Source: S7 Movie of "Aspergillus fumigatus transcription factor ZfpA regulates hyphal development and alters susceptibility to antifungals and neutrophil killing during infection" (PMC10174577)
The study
The authors compare wild-type A. fumigatus (CEA10) with strains in which the gene zfpA is deleted or overexpressed. They test how the strains fare in zebrafish larvae, with human neutrophils, and with antifungal drugs.

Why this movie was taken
It is one of three matching movies (wild type, deletion, overexpression) of germlings exposed to 1 µg/ml caspofungin, an echinocandin antifungal that depletes β-1,3-glucan in the cell wall. This one shows the overexpression strain, OE::zfpA, in which zfpA is driven by the gpdA promoter. The strain makes RFP in its cytoplasm. Single panel: grey transmitted-light image with a magenta overlay, which is most likely the cytoplasmic RFP (the caption does not give the colours). No neutrophils or host cells are mentioned for this movie. One image every 5 min; the printed clock runs from min 000 to min 460. Scale bar 50 µm. The growth medium and microscope for this movie are not stated.

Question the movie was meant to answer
How does a germling of this strain grow, and what happens to its hyphae and their RFP signal, over several hours in caspofungin?

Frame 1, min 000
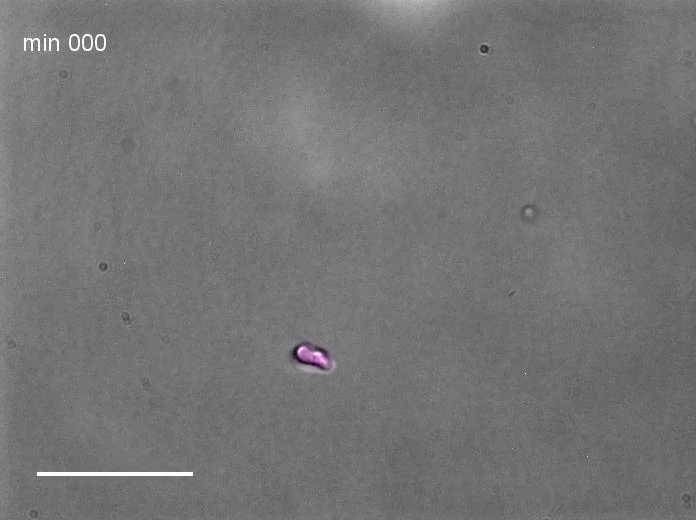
A single germling of *A. fumigatus* has just left dormancy: its conidium has swollen and put out a short germ tube, giving a body only about 12 µm long. Such a cell normally lengthens by tip growth. Vesicles carry membrane and synthases to the apex, where chitin and β-1,3-glucan are made, extruded and then cross-linked, so the wall is soft at the tip and stiff behind it, while turgor drives expansion. Caspofungin inhibits the β-1,3-glucan synthase Fks1, which in other work on *Aspergillus* leaves weak apices that burst or stall, with growth often resuming from subapical compartments or branches behind septa. Fungi commonly compensate by making more chitin. Here ZfpA is forced high by the gpdA promoter, so the experiment asks whether this altered regulation changes how the hypha copes with glucan loss.

For now the cell looks intact. RFP fills both the conidial body and the stubby outgrowth and stops sharply at the cell edge, so the plasma membrane is holding its cytoplasm; the small dim spot inside is probably a vacuole or other organelle excluding the protein. Because RFP is cytoplasmic, its sudden loss from a compartment would report lysis. One frame cannot yet show whether the germ tube is extending.

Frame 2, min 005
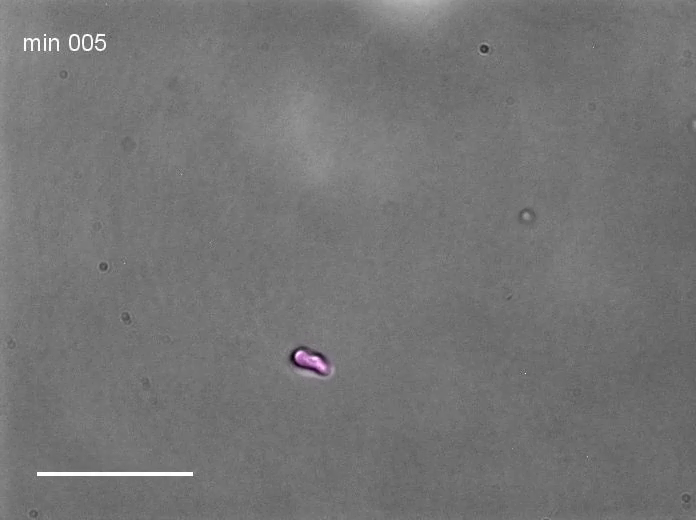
The germling stays intact and changes little over these five minutes. Its conidial body and stubby germ tube keep nearly the same outline, with a gain in length of at most about half a micrometre, close to the blur of the cell edge. Its small change of position is stage drift, since nearby particles shift with it. A young germ tube typically extends only a fraction of a micrometre per minute, so slow tip growth may already be under way.

RFP still fills both parts of the cell, so the plasma membrane has not ruptured. This says little yet about tolerance: caspofungin blocks new glucan synthesis but does not remove the existing wall, so weakness should appear mainly where new wall is being laid down, at a growing apex. I would now hold the earlier vacuole reading loosely, because the uneven interior could equally come from refraction through a thick, rounded cell.

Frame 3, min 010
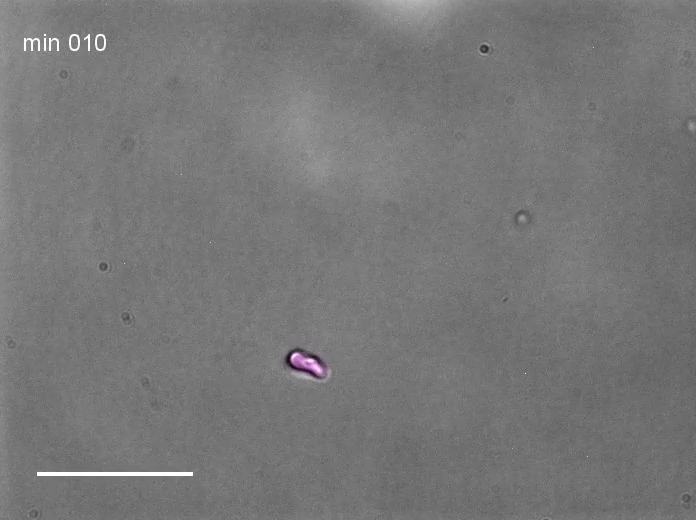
The germling is already lengthening slowly. Its body has gained about 0.6-0.9 µm since the start, near 0.07 µm/min, while its width stays the same, so the gain is along the axis of the germ tube rather than a general swelling. The whole cell also shifts together with nearby particles, which is drift rather than growth.

RFP still fills the cell up to the tip, with no swelling or leakage there, so the existing wall and membrane are holding turgor. Slow extension fits either the normally slow, early phase of germ tube growth or partial limitation as caspofungin begins to reduce glucan supply at the apex. These frames cannot separate the two, and the time of drug addition relative to the clock is not given. A full growth arrest is unlikely. Faster elongation later would favour the normal early phase; a tip that stays stubby or balloons would favour the drug.

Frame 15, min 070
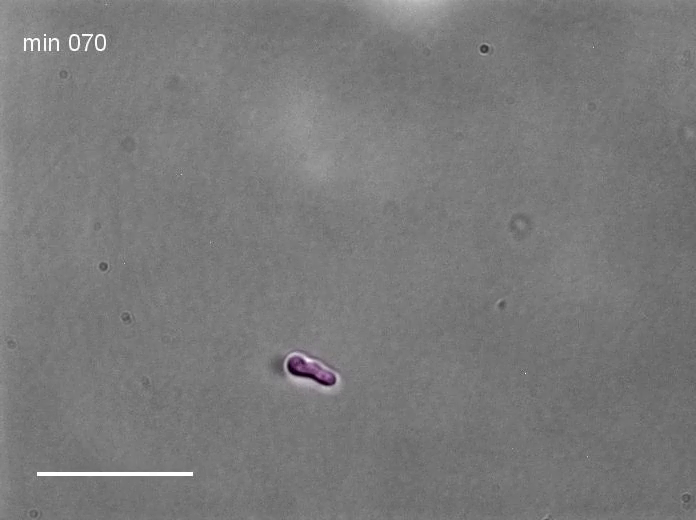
The germling is now clearly growing, and the growth is polarized. Its germ tube lengthens by about 3 µm over the hour, while the swollen conidial end stays about the same size and the tube keeps its width. Secretion and wall building therefore remain focused at the apex. A gain is still seen between min 040 and 070, when focus is steady, so the focus change before that does not account for all of it.

The pace, about 0.05 µm/min, is slow but close to that of the first minutes, so growth has continued throughout with no sign of a stall. Caspofungin could be limiting glucan supply at the tip, or this strain may simply grow slowly at this stage; only an untreated control would tell. The apex stays narrow and rounded without ballooning, so its new wall holds turgor, perhaps with help from extra chitin, which the movie does not report.

RFP still fills the cell. Its darker look follows the focus change, which also alters nearby particles, so it is not evidence of leakage.

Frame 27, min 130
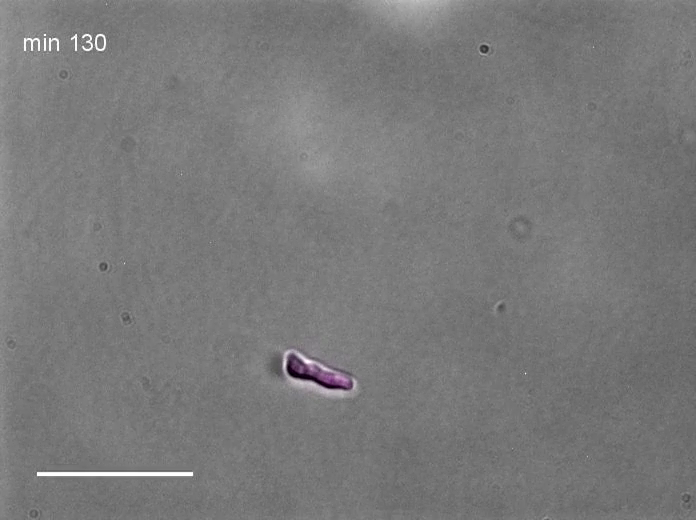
The germling keeps growing by polarized tip extension and now does so faster. Its germ tube gains about 5-6 µm in the hour, near 0.1 µm/min or roughly double the earlier pace, with no pause and somewhat quicker in the second half. The apex stays narrow rather than ballooning, so secretion is still focused there and new wall contains turgor despite caspofungin. The rising pace favours a normally slow early phase over a growth check that deepens with exposure, though without an untreated control the drug could still be slowing growth.

The conidial end also changes shape: rounded until about min 120, it now has a small pointed bulge on the side away from the tube. This may be a second germ tube starting, since *Aspergillus* conidia often set up a second growth site after the first. A local yielding of weakened wall would look similar at this stage; a bulge that elongates at constant width would favour the former.

RFP is retained throughout, so there is no sign of lysis.

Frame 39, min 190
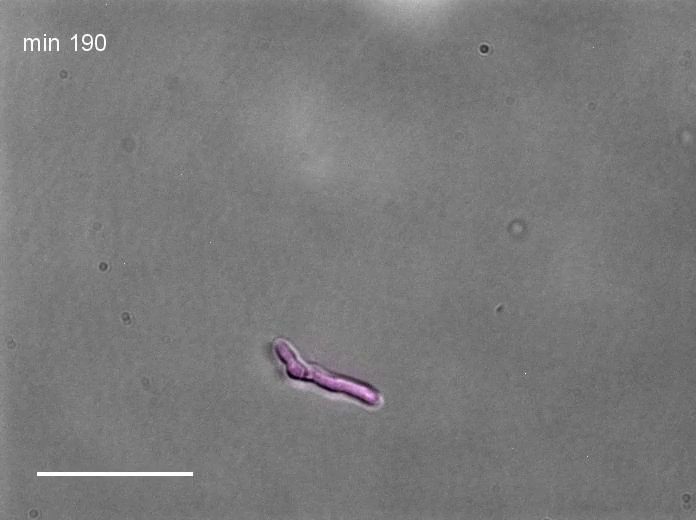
The germling has become bipolar. The bulge on the conidium has lengthened by about 5-6 µm into a narrow tube of fairly even width, so the earlier choice between a second germ tube and yielding wall now favours a germ tube. The conidium has therefore set up a second site of focused secretion while the first stays active: the first tube extends steadily by about 8-9 µm, near 0.14 µm/min and somewhat faster than before. Two apices are now adding wall in caspofungin without ballooning, which points to a working substitute for, or residual supply of, β-1,3-glucan. Extra chitin is one candidate.

A sharp line now crosses the neck between conidium and first tube. It may be a first septum, which could confine later damage to one compartment, but a fold at the neck seen in changed focus would look similar.

RFP fills both tubes, so neither has lysed. Its brighter look at the end coincides with the focus change and need not mean more protein.

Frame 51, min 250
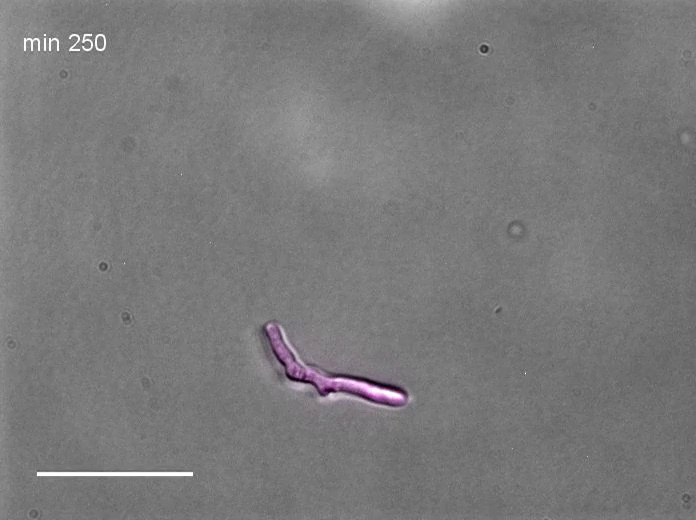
The germling keeps both apices growing and now starts a third outgrowth. The first tube again gains about 8-9 µm, near 0.14 µm/min, so its acceleration has levelled off; the second adds about 6 µm. Both tips stay narrow, so wall building at each still contains turgor in caspofungin.

By min 240 the first tube has a side bump well behind its apex, and by min 250 this is a short, pointed projection. It is probably a lateral branch, although local yielding of weakened wall is not excluded. The hypha kinks there, with the bump on the outer side of the bend and the distal part swung round; uneven wall expansion or the branch pushing on the substrate could do this.

The transverse line at the neck persists, modestly strengthening the septum reading. RFP is now brighter beyond the kink than in the older part, perhaps from vacuolation behind or a difference in focus. The dimmer part keeps its outline and signal, so it has not lysed.

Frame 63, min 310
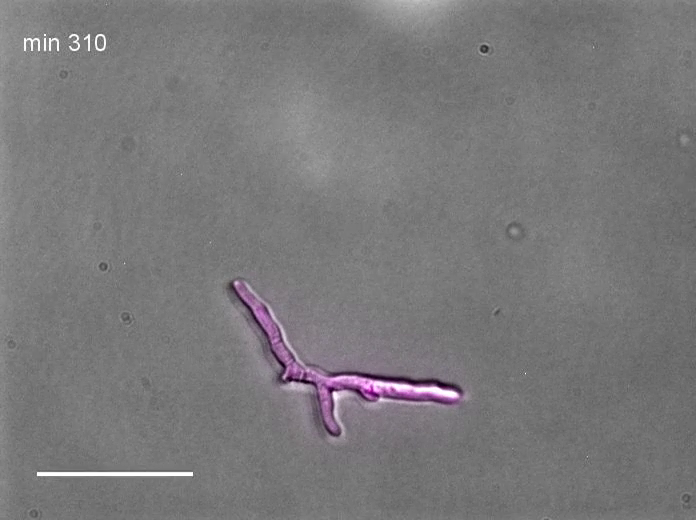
The germling is becoming a branched, compartmented hypha, with at least three apices extending at once. The min 250 projection has lengthened into a narrow tube about 15 µm long, so it was a lateral branch rather than yielding wall. Both older tubes gain roughly 17 µm on the printed clock. About 7 µm of this comes in one step between min 280 and 285, when the two tubes and the lateral branch all lengthen in their different directions while background particles stay put. The matching wild-type and deletion movies jump at the same clock time, so this is a pause in recording, not a burst of growth; at the rates on either side, roughly half an hour of growth went unrecorded. Before and after it, tips extend at about 0.15-0.25 µm/min, modestly faster than earlier.

From min 285, just after that pause, transverse lines cross the second tube and the first tube. They are probably septa, which could confine a later rupture. A small rounded bulge forms beside the line in the first tube, and by min 310 a pointed one on the conidium; either could be a new branch or weak wall.

The tubes' outlines are now slightly wavy, perhaps from uneven wall building under caspofungin. RFP persists in every part, so no compartment has visibly lysed.

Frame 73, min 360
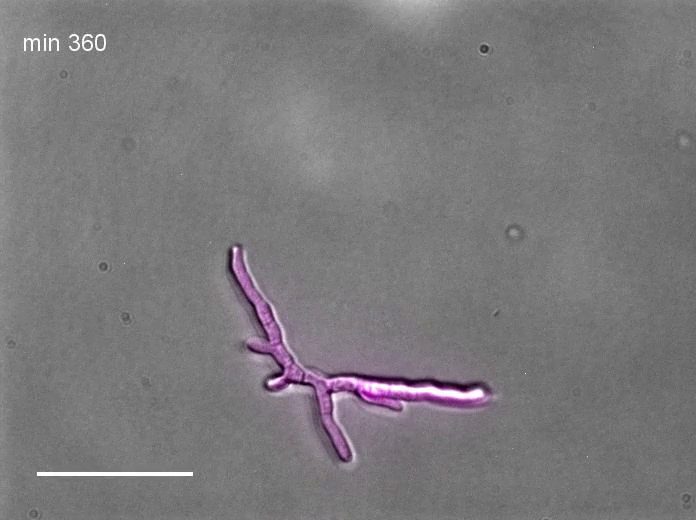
The hypha is now branching heavily while its older apices keep growing, so about six tips are extending at once. The bulges on the first tube and conidium have lengthened into narrow outgrowths rather than ballooning, which favours branches over yielding wall; the conidial one is still short and blunt-ended, so it is less certain. Another bump appears on the second tube by min 320, beside its transverse line, and becomes a side branch of about 7-8 µm.

The first tube, second tube and older lateral branch each gain about 9-11 µm, steadily, near 0.2 µm/min. The new branches therefore add to working tips rather than replace dead ones. Close branching has two known sources here: caspofungin shifts hyphae from apical extension toward lateral branching (PMC11069582), and overexpressing zfpA makes hyphae hyperbranched even without drug (PMC7557911). This movie cannot separate them.

Transverse lines persist, and another seems to cross the lateral branch, strengthening the septum reading; closely spaced septa are also reported for this overexpression without drug (PMC7557911). RFP remains in every part, with no visible lysis, so the walls still bear turgor.

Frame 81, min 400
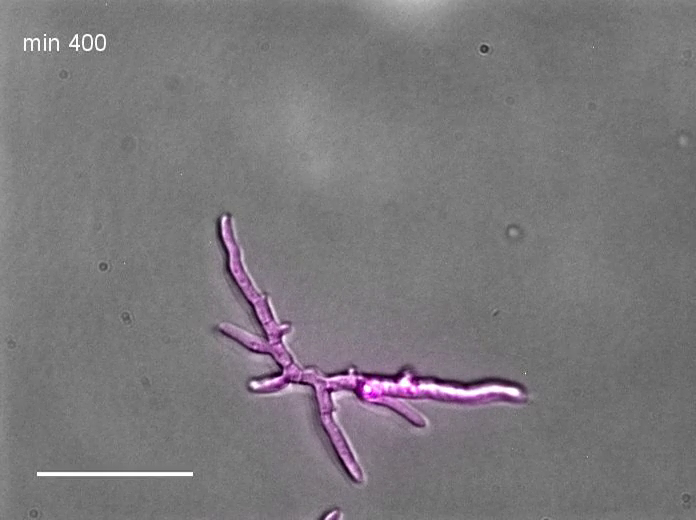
The hypha keeps extending its existing tips while starting another round of branches from older compartments. The first and second tubes each gain about 10 µm, near 0.26 µm/min and modestly faster than before; the older lateral branch gains about 8 µm. The second tube's side branch roughly keeps pace with its parent. The conidial outgrowth lengthens by about 5-6 µm without ballooning, so it now reads as a branch.

Between about min 370 and 400, new bumps form one after another well behind the apices: two on the first tube and two on the second, one of them opposite its side branch. They are probably branch initials, though local wall yielding is not excluded. Delivery of secretory material is apparently enough to support new sites without slowing old tips.

From about min 365-370 an RFP-bright spot stands out at the base of the first tube's branch, and by min 390 it is rounded. It brightens while the RFP of the tube beyond it stays level, so this is a local change. It could be a branch pointing along the optical axis, or local swelling. RFP persists in all compartments, so none has visibly lysed. A neighbouring RFP-positive hypha grows into view from about min 375, so this germling is not the only one elongating.

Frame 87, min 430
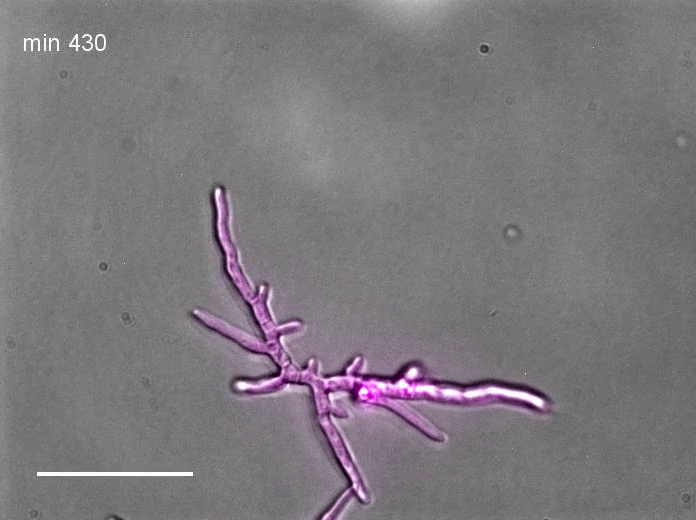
The hypha is confirming its recent bumps as branches and starting more, without slowing its main tips. Both bumps on the second tube and the proximal one on the first lengthen into narrow projections, supporting focused secretion over passive wall yielding; the first tube's other bump stays knob-like, so it could be swelling or a branch pointing out of plane. From about min 400-410, new projections emerge opposite the lateral branch's origin and beside a transverse line on that branch, so older compartments still initiate growth.

The first and second tubes gain about 8-9 µm each, near 0.26-0.3 µm/min, and the second tube's side branch about 9 µm. Wall supply is apparently keeping pace across many apices despite caspofungin. Compensatory chitin remains a possible reason, untested here.

The bright RFP spot keeps enlarging: its brightest zone spreads by about a third in these 30 min while RFP in the distal tube stays level. That fits a branch growing along the optical axis, but local swelling remains possible. RFP is retained throughout, with no visible lysis. The neighbouring hypha reaches the lateral branch's tip region by min 425-430, but this could be overlap; nothing shows fusion.

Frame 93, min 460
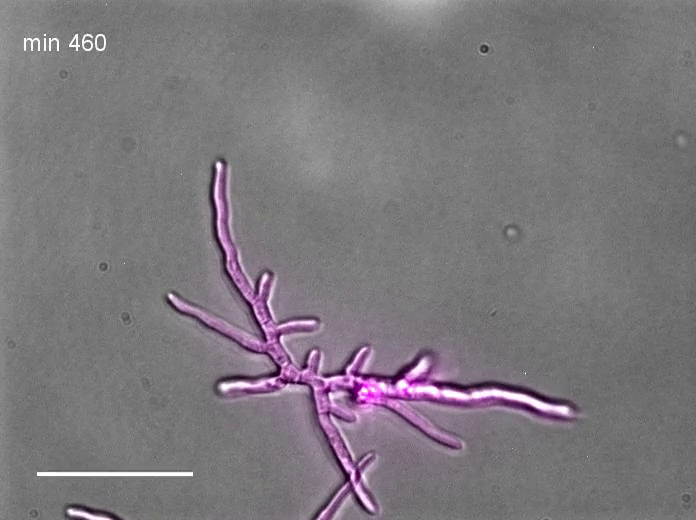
The hypha ends the recording still growing at nearly every apex, with no tip lost by the last printed minute, 460. The first and second tubes each gain about 8 µm, holding near 0.27 µm/min, and the second tube's side branch gains 9-10 µm; the lateral branch and conidial branch add about 5 µm. The knob on the first tube lengthens into a narrow tube whose end blurs out of focus, so it was a branch growing out of plane rather than a swelling.

The neighbouring hypha extends past the lateral branch along its original line while both tips keep growing, so they are crossing, not visibly fusing. A second RFP-filled neighbour extends into view nearby.

The bright RFP spot looks granular and is larger again, yet does not burst; an out-of-plane branch, swelling or clustered organelles remain possible. The faint haze around the hypha is probably out-of-focus RFP, since no compartment empties. Sustained tip growth and retained cytoplasm indicate that these walls bear turgor despite the drug. In the matching movies, by contrast, whole compartments lose RFP at burst tips, first at about min 265 in the wild type and about min 355 in the deletion strain. That fits protection by ZfpA, though each movie follows only one main germling, and wall measurements would be needed to test a role for chitin.

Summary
A hypha grows by delivering vesicles and wall synthases to its apex, where new wall must yield enough to extend yet still hold turgor. Caspofungin attacks this step by inhibiting β-1,3-glucan synthesis. This OE::zfpA germling lengthened slowly from the start, at about 0.05-0.07 µm/min until min 070, and then faster. A second germ tube appeared on the conidium around min 120-130 and was clear by min 190. A lateral branch emerged near min 240-250, and transverse lines, probably septa, became visible from about min 190 onward. More outgrowths formed on the conidium and older compartments from about min 290, with a further wave from about min 370. The two main tubes reached about 0.27 µm/min while branching continued. All tips jump forward together between min 280 and 285, as they do in the matching movies, so the recording paused there and later clock times probably understate exposure by roughly half an hour. By min 460 the first tube was about 90 µm long, the second about 70 µm, and the colony had about a dozen tips. RFP stayed in every compartment, with no visible bursting.

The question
In caspofungin, this germling becomes a branched hypha whose established tips keep extending as new ones form. Its cytoplasmic RFP is retained throughout, so no compartment visibly lyses. Frames at min 070, 250, 360 and 460 show this clearly for one germling; two neighbouring hyphae entering late also elongate with RFP intact. RFP brightness changes with focus, so retention is informative but intensity is not, and a small leak could be missed. The matching movies show what failure looks like: compartments turn grey behind burst tips, repeatedly from about min 265 in the wild type and from about min 355 in the deletion strain. The comparison favours protection by ZfpA, and in other work overexpression made germlings highly tolerant of caspofungin lysis in this genetic background (PMC11069582). It rests here on one main germling per strain, and this one began smaller than the wild-type example. Its main tubes extend at about the wild-type pace and well below the fastest deletion hyphae before they burst, so resistance to lysis need not mean unimpaired growth; that needs an untreated control.

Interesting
1. Branches arise close together, some opposite each other or beside transverse lines, without slowing the main tips. Overexpressing zfpA alone causes hyperbranching and closer septa without drug (PMC7557911), so this may be largely the strain's own habit, with caspofungin adding to it. I am confident of the pattern, not of each cause's share. Branch spacing with and without drug, plus septum staining and a tagged polarity marker, would test it.

2. The RFP signal concentrates in a spot at the base of one first-tube branch from about min 365-370, rounds up by min 390, and keeps brightening and spreading to min 460, when it looks granular. An out-of-plane branch is the simplest reading; swelling, clustered organelles or protein aggregates remain possible. In the wild-type movie a similar bright spot became a side knob and then burst, so this could be a site at risk. Confidence in any one reading is low. Confocal stacks with a membrane-integrity dye and longer recording would separate them.

3. The tubes become slightly wavy from about min 285-310 while still extending. Wall stiffness may vary around or along the growing tip, or the tips may be steering around the substrate. I am moderately sure of the waviness. Chitin and glucan staining during growth, with drug-free controls, would test this.

